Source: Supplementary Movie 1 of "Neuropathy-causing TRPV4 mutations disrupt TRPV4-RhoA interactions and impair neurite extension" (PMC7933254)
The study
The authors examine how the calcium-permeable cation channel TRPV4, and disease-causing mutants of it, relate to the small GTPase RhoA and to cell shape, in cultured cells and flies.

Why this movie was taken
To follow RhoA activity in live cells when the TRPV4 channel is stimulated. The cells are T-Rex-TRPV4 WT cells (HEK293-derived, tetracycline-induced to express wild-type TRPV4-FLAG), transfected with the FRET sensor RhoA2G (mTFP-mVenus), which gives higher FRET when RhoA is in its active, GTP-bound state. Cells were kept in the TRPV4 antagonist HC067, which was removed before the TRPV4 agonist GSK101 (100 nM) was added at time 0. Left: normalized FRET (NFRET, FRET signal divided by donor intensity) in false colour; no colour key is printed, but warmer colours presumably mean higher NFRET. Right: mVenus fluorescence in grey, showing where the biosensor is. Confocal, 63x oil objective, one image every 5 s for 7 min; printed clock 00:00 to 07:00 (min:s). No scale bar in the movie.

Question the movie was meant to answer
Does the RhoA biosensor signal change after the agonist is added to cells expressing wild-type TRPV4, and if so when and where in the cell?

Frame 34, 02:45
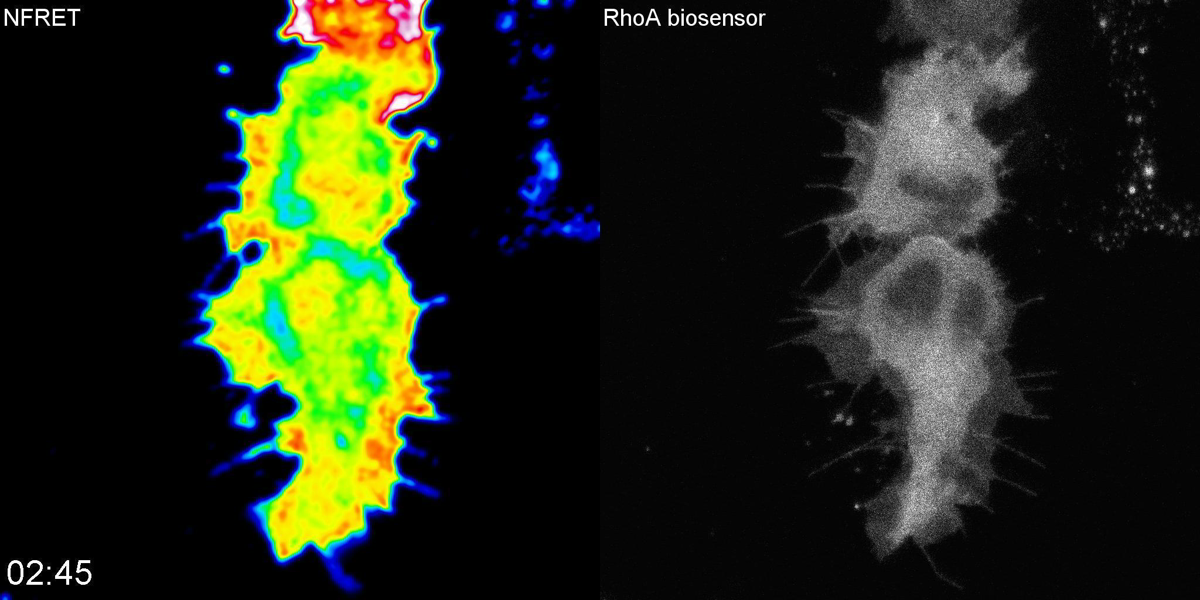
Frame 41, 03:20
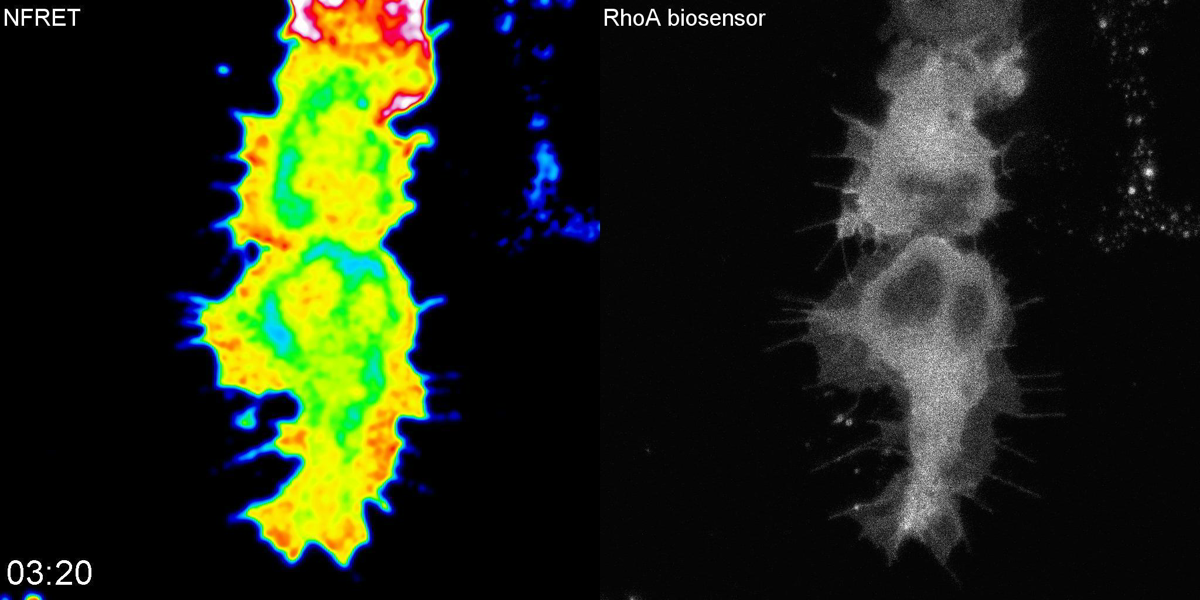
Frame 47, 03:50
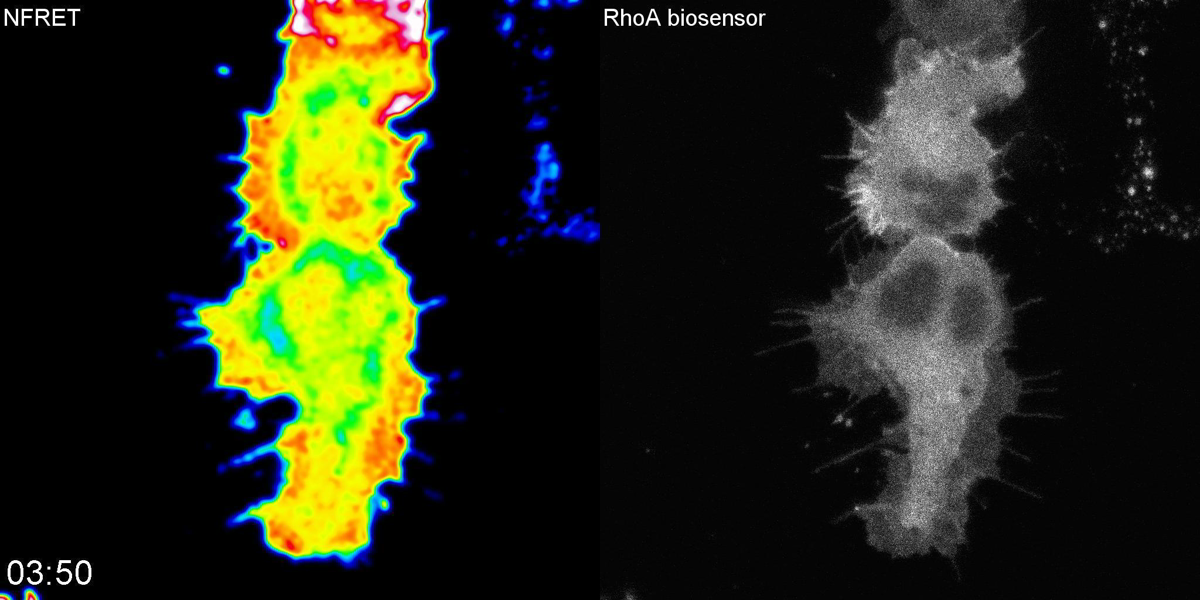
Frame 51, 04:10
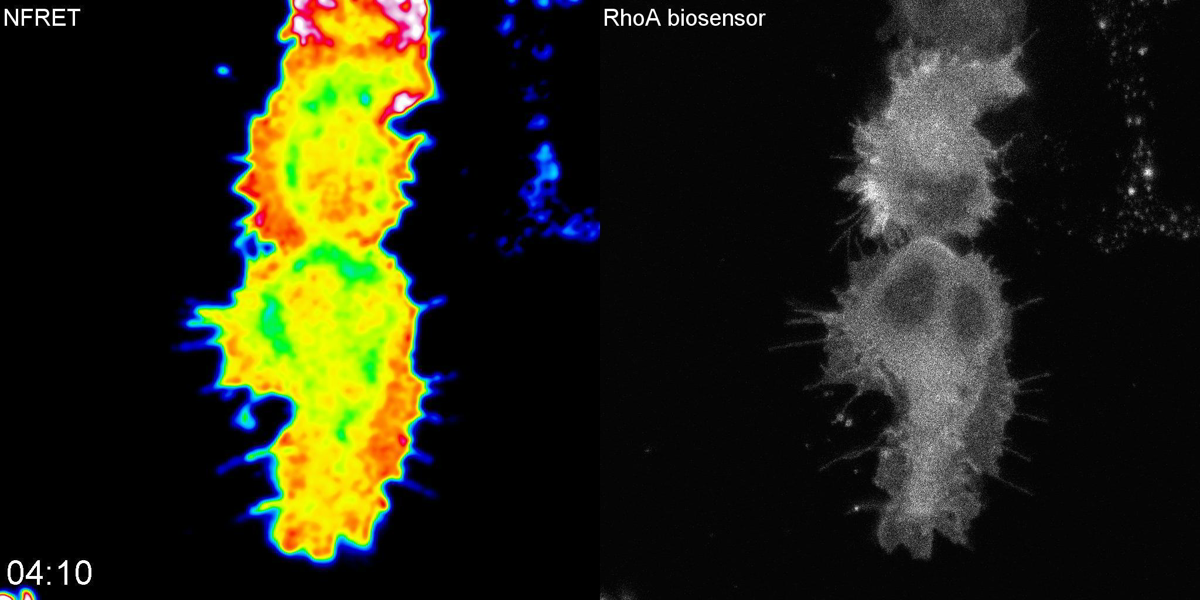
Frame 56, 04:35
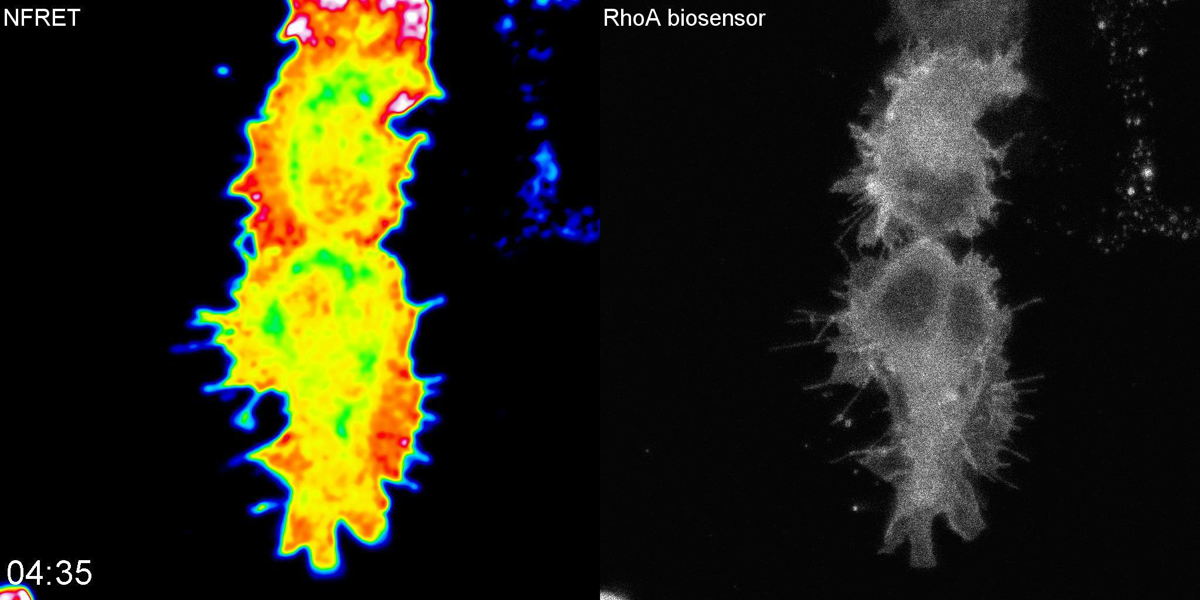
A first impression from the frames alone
RhoA activity turns up in two touching cells one after the other, after three minutes of silence. Seen: NFRET drifts slightly down for about three minutes. It then turns up in the upper cell just after 03:05 and in the lower cell about 20 s later, with similar curves, half the gain near 03:40 and 04:00, and a peak near 04:45-04:50. Inference: a bath-applied agonist with graded coupling should act early and in both cells at once. A long lag with a steep rise suggests a threshold step, such as slow antagonist unbinding followed by regenerative calcium entry. Because the cells touch and respond in order, a signal passed through the contact or released locally is also possible. With only two cells, order by chance is just as possible.

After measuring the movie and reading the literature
Two touching cells switch on RhoA in turn
About three minutes after a channel-opening drug was added, the RhoA sensor rose in two touching cells about 12-20 seconds apart; this is most simply read as ordinary differences between cells, and the cause of the long wait could not be tested.

When TRPV4 is opened, calcium enters and RhoA is switched on. The first reader noticed that in Movie 1 this takes about three minutes and that two touching cells go one after the other. What cannot be tested here comes first: Movie 1 has no calcium channel and no vehicle, washout or gap-junction control, and it holds one pair of cells.

The timing is real for that pair. With colours turned back into numbers, the upper cell reaches half its gain at 219 s and the lower at 236 s. The gap is 12-20 s by three measures, with a bootstrap range of 15-24 s against about 6 s for random halves of one cell. Both cells peak near 4:45-4:50. Sensor brightness does not explain the rise. The FRET panel appears smoothed over time, which blurs absolute onset but not the order.

Does one cell tell the other? The evidence leans against it, modestly. The lower cell's contact end rises last, at 243 s against 227 s at the far end. The slope is negative at all five tile sizes, but one interval touches zero, and the upper cell tends the same way, so cell shape may be involved. This speaks against a RhoA front leaving the contact, not against a fast calcium signal. In Movie 3, one cell lying flush against a strong calcium responder barely follows, but three close cells there do rise within 30 s of each other. Neighbours are also staggered in Movies 2 and 4, by 8 to 72 s, and calcium starts unevenly in wild-type neighbours. Ordinary differences between cells are enough.

The wait itself is unexplained. Half-rise ranges from about 155 s to 640 s across five movies, but a field effect is not significant in wild type alone (p=0.16). In the one movie with calcium, a mutant, most of the wait precedes calcium. Equally pre-treated wild-type cells show calcium within 30 s, so antagonist unbinding alone is doubtful. Co-expressed RhoA delays and lowers calcium entry in another cell type, so RhoA carried by the sensor could contribute; sensor brightness gives mixed evidence.

The paper plots the average dip, lag and peak (Fig. 5d) and skips the onset in its example frames. I found no mention of neighbours. What is left as new is a small order in one pair. The practical caution is limited to these examples: the mutant movie starts later than the wild-type one, opposite to the published average, so single movies should not be used to compare onset.

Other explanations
For the order:
1. Signal through the contact or local release (about 8%). For: the cells touch; in Movie 3 three close cells have their steepest calcium rise at 590, 610 and 620 s after a long wait. Against: the lower cell's contact end is last (243, 232, 227 s from near to far). Slope is negative in 5 of 5 tile sizes, but the bootstrap interval reaches zero in 1 of 5 (15 px: -15.7 to +0.3 s per 100 px) and rho is only -0.26 to -0.65. The upper cell also tends to be late at its contact end (intervals exclude zero in 2 of 5), so this may be a general property such as cell shape. NFRET is downstream of calcium, so it excludes only a RhoA front from the contact, not a fast calcium signal. In Movie 3, 1 flush neighbour (right) went only from 39 to about 57 calcium units while the left went from 31 to 107, and its NFRET fell overall.
2. Drug front crossing the field (about 5%): direction unknown, untested.
3. Intensity, focus or display artefact (about 3%): a check argues against.
For the wait (not exclusive of the order):
4. Threshold with regenerative calcium entry (about 15% as main cause). For: lag then fairly steep transient; suggested calcium sensitisation of TRPV4 (PMC3038856). Against: the Movie 3 left cell creeps for about 90 s first; smoothing makes steepness weak.
5. Slow HC067 unbinding. For: all cells pre-treated. Against as sole cause: equally pre-treated cells in Supplementary Fig. 5a show calcium within 30 s.
6. RhoA carried by the sensor restraining TRPV4 (about 12%, raised after opening Supplementary Fig. 4). For: with co-expressed RhoA, GSK101 calcium leaves baseline visibly later and climbs more slowly, in MN-1 cells at 15 nM. Against: the brighter upper cell went first, and in Movie 3 two dim cells were as late (steepest 610, 620 s) as the sensor cell (590 s); but another dim cell, botleft2, was steepest at 440 s and the botleft region rose at about 270 s, and the brightest, right, responded least, which favours this rival. Mixed.

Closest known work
Nearest: PMC7933254 (source, opened). Same movie, averaged lag and peak in Fig. 5d. Left as new: only the 12-20 s order of one pair.
PMC3038856 (opened by passages): GSK101 on TRPV4 HeLa cells; current peaks within about 1 min, calcium at 1.9±0.3 min, suggested calcium sensitisation. Same drug and channel; no RhoA or antagonist pre-treatment; I saw no per-cell delays in the passages.
PMC11548655 (opened by passages): ionomycin raises a RhoA FRET sensor, first peak at 4 min, then a second rise. Same minutes-scale calcium-to-RhoA delay; averaged, fibroblasts.
PMC11974816 (preprint, opened by passages): TRPV4 to RhoA through CaMKII and TEM4; no neighbour timing seen.
PMC10290081 (opened by passages): TRPV4-RhoA structures; no neighbour timing seen.
PMC5640625 (not opened; abstract opening only): astrocyte calcium waves through gap junctions and ATP, a true cell-to-cell wave.
PMC6351496 and PMC9008486: queried, no matches for timing words, so not evidence either way.

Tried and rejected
Rejected: intensity artefact; repeated frames; gap as tile noise.
Weakened: spread from the contact (modest and size-dependent; the upper cell shows a similar tendency).
Weakened, my own claim: dish-level delay is not significant in wild type alone (p=0.16). In that test I assigned approximate single values per cell from checks, counted Movie 3 as one cell and Movie 5 as 160 s, and left out the unresponsive or noisy cells (Movie 1 top cell, Movie 3 right and middle cells, Movie 5 top end), which understates within-field spread.
Not decided: sensor-RhoA load (mixed); drug front; antagonist unbinding.
Limits: colour inversion is approximate; the mobile margins were excluded; a mutant line supplies the only calcium; the Movie 3 botleft region started bright and rose at about 270 s, so waits differ greatly inside that field.

